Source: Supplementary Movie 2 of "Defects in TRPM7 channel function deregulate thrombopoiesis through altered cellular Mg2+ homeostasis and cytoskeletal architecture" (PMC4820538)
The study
The authors delete Trpm7 in the megakaryocyte/platelet lineage of mice (Trpm7 fl/fl-Pf4Cre) and test what the channel does in platelet production. Megakaryocytes are the large bone marrow cells that make platelets, normally by extending long protrusions (proplatelets) into marrow blood vessels (sinusoids).

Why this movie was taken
To watch knockout megakaryocytes in the living animal; a control mouse is in a separate movie. Intravital two-photon microscopy of skull bone marrow in an anaesthetised mouse, single panel. Green: anti-GPIX-Alexa Fluor 488, labelling megakaryocytes and platelets. Red: injected tetramethylrhodamine dextran, labelling the vessels. The printed clock runs from 00:00 to 29:55 min, about 5 s per distinct frame (calculated from the frame count). Scale bar 50 µm.

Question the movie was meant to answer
What do the green megakaryocytes do over half an hour, do they change shape, extend protrusions or release fragments, and where relative to the vessels?

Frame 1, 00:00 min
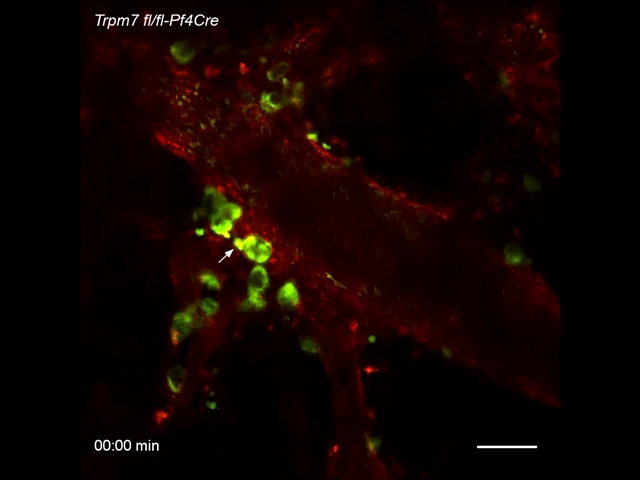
Megakaryocytes sit where they can deliver platelets to the blood, against the wall of a wide marrow sinusoid and around its side branches, which the dextran fills. In normal marrow, a mature megakaryocyte draws on a large internal membrane reserve to push processes through the endothelium, where flow breaks them into platelets. These may be thin, microtubule-driven proplatelets, but in mouse marrow thick protrusions, over 3 µm wide, were the commoner exit in one study (PMC6211653). TRPM7 admits Mg²⁺, Ca²⁺ and Zn²⁺ and carries a kinase that can phosphorylate myosin II (PMC7582524), so its loss could disturb the cytoskeleton that controls this process. The movie tests whether cells without it can still extend and shed.

At the start, these cells are mostly compact and rounded, about 15-20 µm across, and several cluster on one side of the large vessel. Anti-GPIX outlines some as a rim around a dim interior, probably where the optical section crosses the nucleus. The arrowed cell bears a blunt, broad-based knob, under 10 µm long, pointing along the vessel margin toward a neighbouring cluster, with a dark gap between them. It could be a short, bulky protrusion, a bleb or an abutting fragment, and one frame cannot decide. No long, beaded proplatelet is evident in the lumen. Fine GPIX-positive flecks and streaks there are probably platelets carried by flow during the scan, so blood already contains some.

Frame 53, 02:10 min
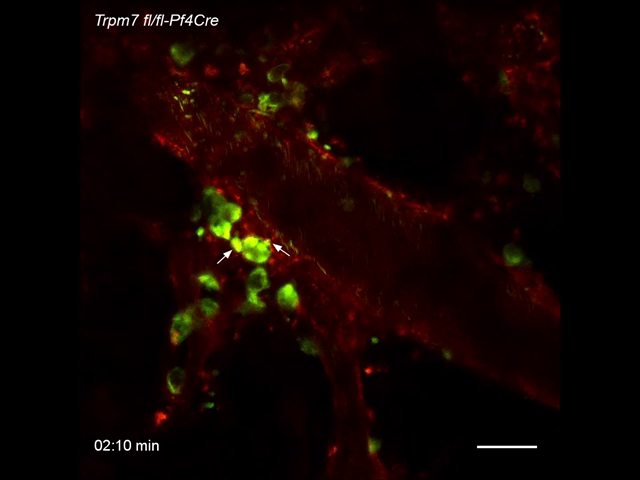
The arrowed megakaryocyte is remodelling its surface slowly, and both of its outgrowths stay short and thick. Its knob swells over about two minutes from the cell's edge into an oval lobe, roughly 7 by 11 µm, that nearly bridges the gap to the neighbouring cluster while its own join to the cell narrows. Growth from a broad base makes a chance abutting fragment less likely. By 01:50 a second, newly arrowed bump, only a few micrometres across, appears at the cell's vessel-facing corner and persists. The cell body also broadens slightly, from about 15 to 17 µm, while neighbouring megakaryocytes hardly change, so a general focus shift is unlikely to explain the new lobe.

In other cells a bleb usually expands within 10-30 s and is pulled back over 1-2 min (PMC4632591). A lobe that keeps enlarging for two minutes is slow for a bleb, so a short, bulky proplatelet-like protrusion fits at least as well; GPIX shows neither its actin nor its microtubules. Neither lobe visibly detaches or enters the lumen as a strand. The GPIX-positive streaks there change position between 5 s scans, supporting flowing platelets rather than attached proplatelets.

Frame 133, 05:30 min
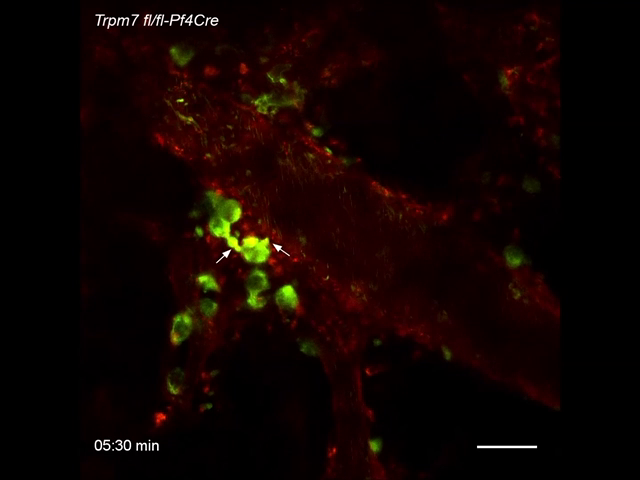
The arrowed megakaryocyte's lobe reaches the neighbouring cluster and becomes a bead held between two cells, still without sending a shaft into the sinusoid. By about 03:25 the lobe has moved a few micrometres and its far side merges with the cluster's GPIX signal. From then to 05:30 that junction is brighter than the narrow neck back to the arrowed cell, and at about 04:35-04:50 the neck dims further before recovering. The lobe grew out of the arrowed cell, so it may be that cell's process adhering to the neighbour. A process from the neighbour meeting it would look the same.

The bead is about 7 µm wide and, with its neck, about 15 µm long. A bead on a neck resembles a short, stalled proplatelet; local constriction by actomyosin is one guess for the neck, which GPIX cannot test. The vessel-facing bump opens into one or two tiny hollow loops at about 03:40-04:50, then sharpens into a spike a few micrometres long by 05:30. No release is visible.

Neighbours largely keep their positions; sharper outlines in the cluster and dimming of small bodies on the opposite wall near 05:00 may reflect a slight focus shift.

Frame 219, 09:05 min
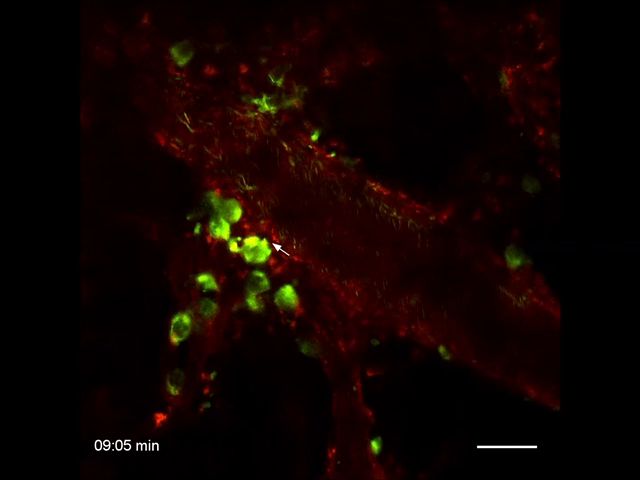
The arrowed megakaryocyte keeps remodelling locally, but over these three and a half minutes it neither elongates a proplatelet nor visibly sheds a fragment. Its bead changes from a compact body to an uneven, curved one from about 06:50, as it extends a limb toward a small GPIX-positive speck that was already lying beside it. The junction with the neighbouring cluster fades by about half, and by 09:05 both it and the neck to the arrowed cell are thin and of similar brightness. The bead therefore hangs between two cells by two slender links, and neither cell is favoured as its present owner.

The vessel-facing spike settles into a blunt cone a few micrometres long, again without a strand in the lumen. Continued reshaping without net extension could mean that cortical tension resists elongation, but neither tension nor microtubules are labelled here, and normal proplatelets also pause and retract. The cell's centre dims relative to its rim, probably because the optical section has moved nearer the nucleus. Most neighbours remain rounded and in place, whereas the irregular GPIX-positive structure across the sinusoid looks more compact and spiky, through reshaping or that same change of section.

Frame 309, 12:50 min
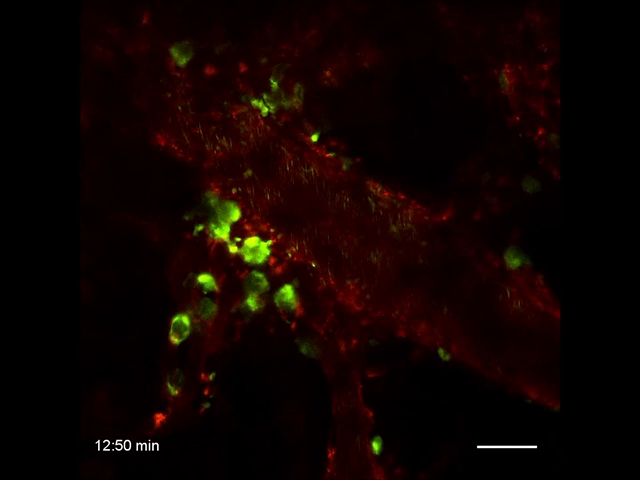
The arrowed megakaryocyte draws out its longest vessel-facing point so far, but that point neither lengthens into a shaft nor visibly sheds. Its bump sharpens from about 10:50 into a spike roughly 5 µm long, which keeps its tip in place through 12:50. At 12:10 a bright GPIX-positive thread, nearly 30 µm long, lies along the sinusoid margin in one 5 s scan and is absent from the scans before and after.

This thread is more likely passing platelets, or a proplatelet already adrift in the blood, than a process pulled from this cell. It starts a few micrometres from the spike, on the luminal side of dextran-bright bodies along the wall. The spike looks the same before and after, and a shorter streak lies along the same margin at 11:55. Single scans 5 s apart cannot exclude a very quick release.

The bead on the other side looks smaller in this plane, about 9 by 6 µm by 12:50, and remains between two thin links of similar brightness, one to the arrowed cell and one to the neighbouring cluster. Most other megakaryocytes stay rounded.

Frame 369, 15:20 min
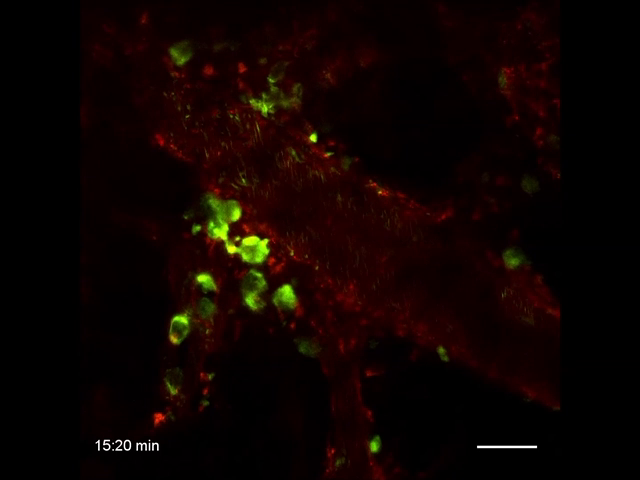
The megakaryocytes still release nothing visible into the sinusoid. Thin GPIX-positive streaks recur along the arrowed cell's wall, as at 13:30 and 14:10, and are gone in neighbouring scans; at 14:40-14:55 others appear along the opposite wall, where the arrowed cell could not supply them. Platelets moving along the margins explain this pattern better than repeated shedding from one cell. The cell keeps only its short vessel-facing spike, a few micrometres long, whose end becomes hooked and then forked without advancing into the lumen.

Remodelling continues away from the lumen. From about 14:05 the neighbouring cluster tapers toward the bead, and by 15:20 a nearly continuous GPIX-positive bridge links the two cells, while the thin link between bead and arrowed cell is about as bright as before. The bead may therefore be part of the neighbour's process, or a contact between both, though GPIX cannot show whether the membranes are continuous. Most other megakaryocytes remain rounded and stationary.

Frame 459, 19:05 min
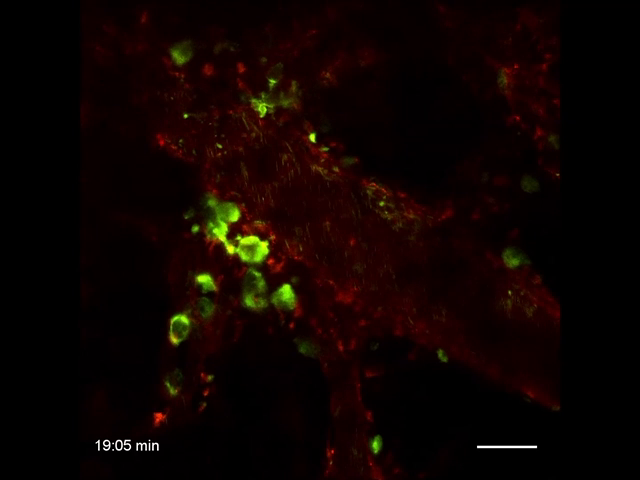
The bead separates from the arrowed megakaryocyte for about a minute and stays with the neighbouring cluster, and no cell has extended a shaft into the sinusoid. The bridge brightens from about 15:30 into a continuous, tapering GPIX-positive strand ending in the bead. Between about 16:20 and 17:30 a dark gap opens between bead and arrowed cell, widest near 16:50, and by 18:00 the two touch again. This is the clearest sign that the bead is now more firmly joined to the neighbour, although it first appeared as a knob on the arrowed cell and a link just outside the plane could be missed. A strand about 15 µm long that runs between cells suggests a stalled process or adhesion, not productive proplatelet growth.

The arrowed cell shows a brighter rim around a dimmer centre, probably because the section passes nearer its nucleus; this says little about tension. Only small knobs project from it.

Along the opposite wall, curled GPIX-positive streaks become frequent again at 17-19 min, at a level seen in earlier bursts, with shapes that keep changing. In the side branch, a few bright GPIX-positive bodies linger for about 40 s, from 18:20 to 19:00, joined to no megakaryocyte. They are probably slowed platelets or small fragments.

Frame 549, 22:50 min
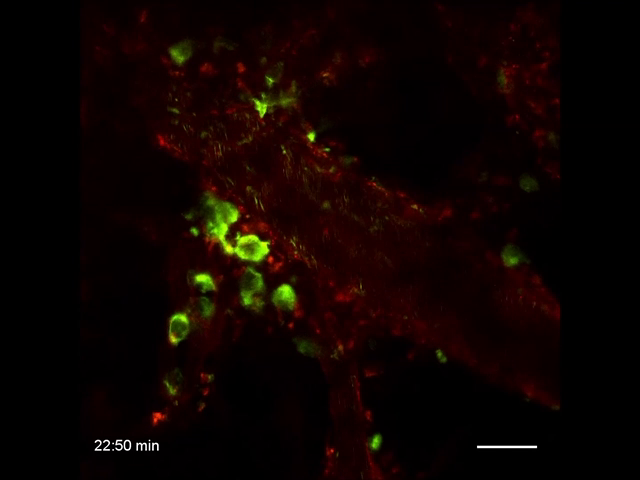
The megakaryocytes keep changing shape where they sit, and after almost 23 minutes none has put a shaft into the sinusoid or visibly lost a fragment. The strand from the neighbouring cluster persists, and the bead's contact with the arrowed cell strengthens from about 21:30, so that by 22:50 the bead is less distinct and flattens against it. That fits a lasting contact or stalled process, and it leaves the bead's ownership open. The arrowed cell flattens slightly, with a pointed corner facing the vessel and a few tiny surface projections, so its surface is still active but yields no net extension.

The dimmer megakaryocyte beside it regains a notch in its lower half from about 20:00 to 21:00, at the place where one lay in the first minutes. This is either slow reshaping or the section returning to a level that shows it.

In the blood, curled GPIX-positive threads crowd the broad end of the sinusoid beyond the cluster in a single scan at 21:35, with one short thread near the arrowed cell, and have mostly gone by 22:10. Such brief, scattered appearances again favour passing platelets over attached proplatelets.

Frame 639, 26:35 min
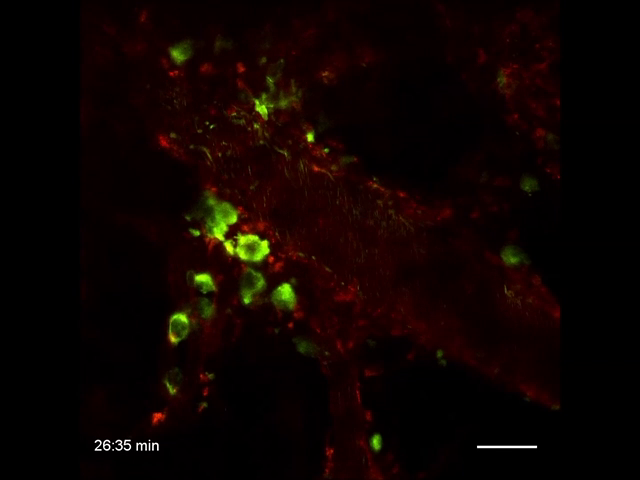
The arrowed megakaryocyte stays active at its surface, yet it extends no shaft. From about 24:40 it rounds out and its rim becomes scalloped, with several knobs and fine projections of a few micrometres around much of its edge by 26:35. Protrusion spread around the cell points away from one polarized outgrowth into blood; ruffles, short stalled protrusions or blebs could all look like this, and neither actin nor myosin is labelled.

The strand from the neighbouring cluster remains through 26:00, then loses much of its brightness within about half a minute, and by 26:35 it looks nearly interrupted, while the bead is distinct again and broadly abuts the arrowed cell. The bead therefore keeps contact with both cells by links that strengthen and weaken in turn; a single plane cannot show whether the link broke or left focus.

At 25:10 and 25:20 bright GPIX-positive threads, up to about 20 µm long, lie along the sinusoid margin past the arrowed cell. Each is present in one 5 s scan, and the 25:20 thread is separated from the cell by a gap. That fits passing platelets, though a released fragment cannot be excluded. The dimmer megakaryocyte's lower half narrows to a point, through reshaping or focus; most others hold position.

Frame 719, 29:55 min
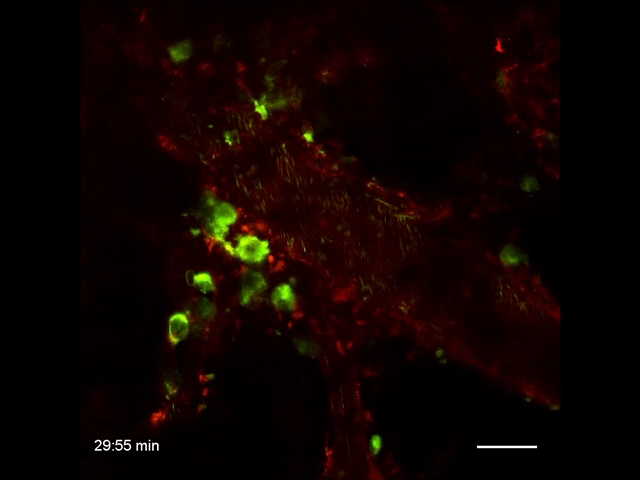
The arrowed megakaryocyte ends the half hour as it began, compact against the sinusoid wall. Its edge stays scalloped, with knobs of a few micrometres, but none grows into a shaft. The strand from the neighbouring cluster stays thin and varies in brightness, and is continuous again by 29:55, with the bead drawn into a short band against this cell, so the near-gap at 26:35 was probably not a lasting break. The dimmer megakaryocyte's pointed end blunts again, through reversible reshaping or focus.

In the sinusoid beyond the cluster, a loose GPIX-positive clump about 10 µm across appears at 29:30 and holds its place in all six scans to 29:55 while its outline changes. Flowing flecks rarely stay put between scans, so this clump is slowed or attached. A smaller bright body lingered in this region at about 28:05-28:20. The clump joins no visible megakaryocyte. It could be a platelet aggregate, platelets around a leukocyte, or a megakaryocyte fragment that caught there.

Overall, the knockout cells' surfaces are active, but extension into blood is not seen. Excess myosin IIA contractility from disturbed Mg²⁺ balance could explain this, but nothing here measures it, and half an hour in one field cannot establish a defect, since normal megakaryocytes also rest.

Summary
Megakaryocytes sit against marrow sinusoids. In normal marrow they push thin proplatelets or thicker protrusions through the endothelium, and flow breaks these into platelets. Here the TRPM7-deficient cells stayed mostly compact, about 15-20 µm across, and held position for 30 minutes while their surfaces kept changing. The arrowed cell bore a broad-based knob at 00:00 that swelled, reached the neighbouring cluster by about 03:25 and became a bead on a narrow neck. The bead's two links strengthened and weakened in turn: it parted from the arrowed cell at about 16:20-17:30 while held by the cluster, and its link to the cluster thinned near 26:35. A vessel-facing bump, present from 01:50, sharpened into a spike about 5 µm long from 10:50 and went no further; by 26:35-29:55 the cell's edge was scalloped all round. Threads at 12:10 and 25:20 each lasted one 5 s scan and were probably passing platelets. Active surfaces without elongation are consistent with excess myosin IIA contractility, as suggested for TRPM7 loss, but neither myosin nor tension was measured here.

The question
Partly answered. The megakaryocytes do change shape, and the arrowed cell does so most clearly. Protrusions are short and thick: a bead and bridge running beside the sinusoid between cells, and a small spike facing the vessel. I saw no sustained shaft in the lumen and no unambiguous release. The single-scan threads, and a stationary clump at 29:30-29:55, leave small releases possible, since none can be traced to a cell. One optical plane can miss processes above or below it. In the movie labelled WT, a thin proplatelet over 50 µm long stays in the lumen for about 6-7 minutes. In the other knockout movie, a thick protrusion roughly 15-20 µm long stays attached for over ten minutes, and bright fragments then gather beside it. (I follow the labels printed in the frames; the file captions give these two movies the other way round.) The contrast fits impaired extension without TRPM7, but one selected field each cannot prove it, and thick protrusions were the commoner exit in one study of mouse marrow (PMC6211653).

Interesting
1. The bead-and-bridge contact runs between megakaryocytes rather than into blood, and the bead appears to change partner, from a knob on one cell to a body held by the other. It could be a stalled, misdirected proplatelet, a piece handed over, or simple adhesion. Confidence is high that the links change, low on their nature. Mosaic membrane labelling with z-stacks would show ownership, and a tubulin reporter would show whether it has a microtubule core.

2. A small megakaryocyte beside the side branch has a thin, hollow GPIX-positive loop at 29:55, with a fainter outline at 22:50. This may be a long-lived membrane bleb; an adjoining cell edge brought in by a slow change of focus is possible. Confidence is low to moderate. Faster z-stacks with an actin reporter, with and without a myosin inhibitor, would test it.

3. The GPIX-positive structure across the sinusoid goes from rounded bodies (00:00) to a spread mass (05:30) to a compact, spiky form (22:50-29:55). It could be a remodelling or fragmenting megakaryocyte, or a phagocyte carrying platelet material. The change is clear, but focus may contribute. Macrophage and viability markers would distinguish these.

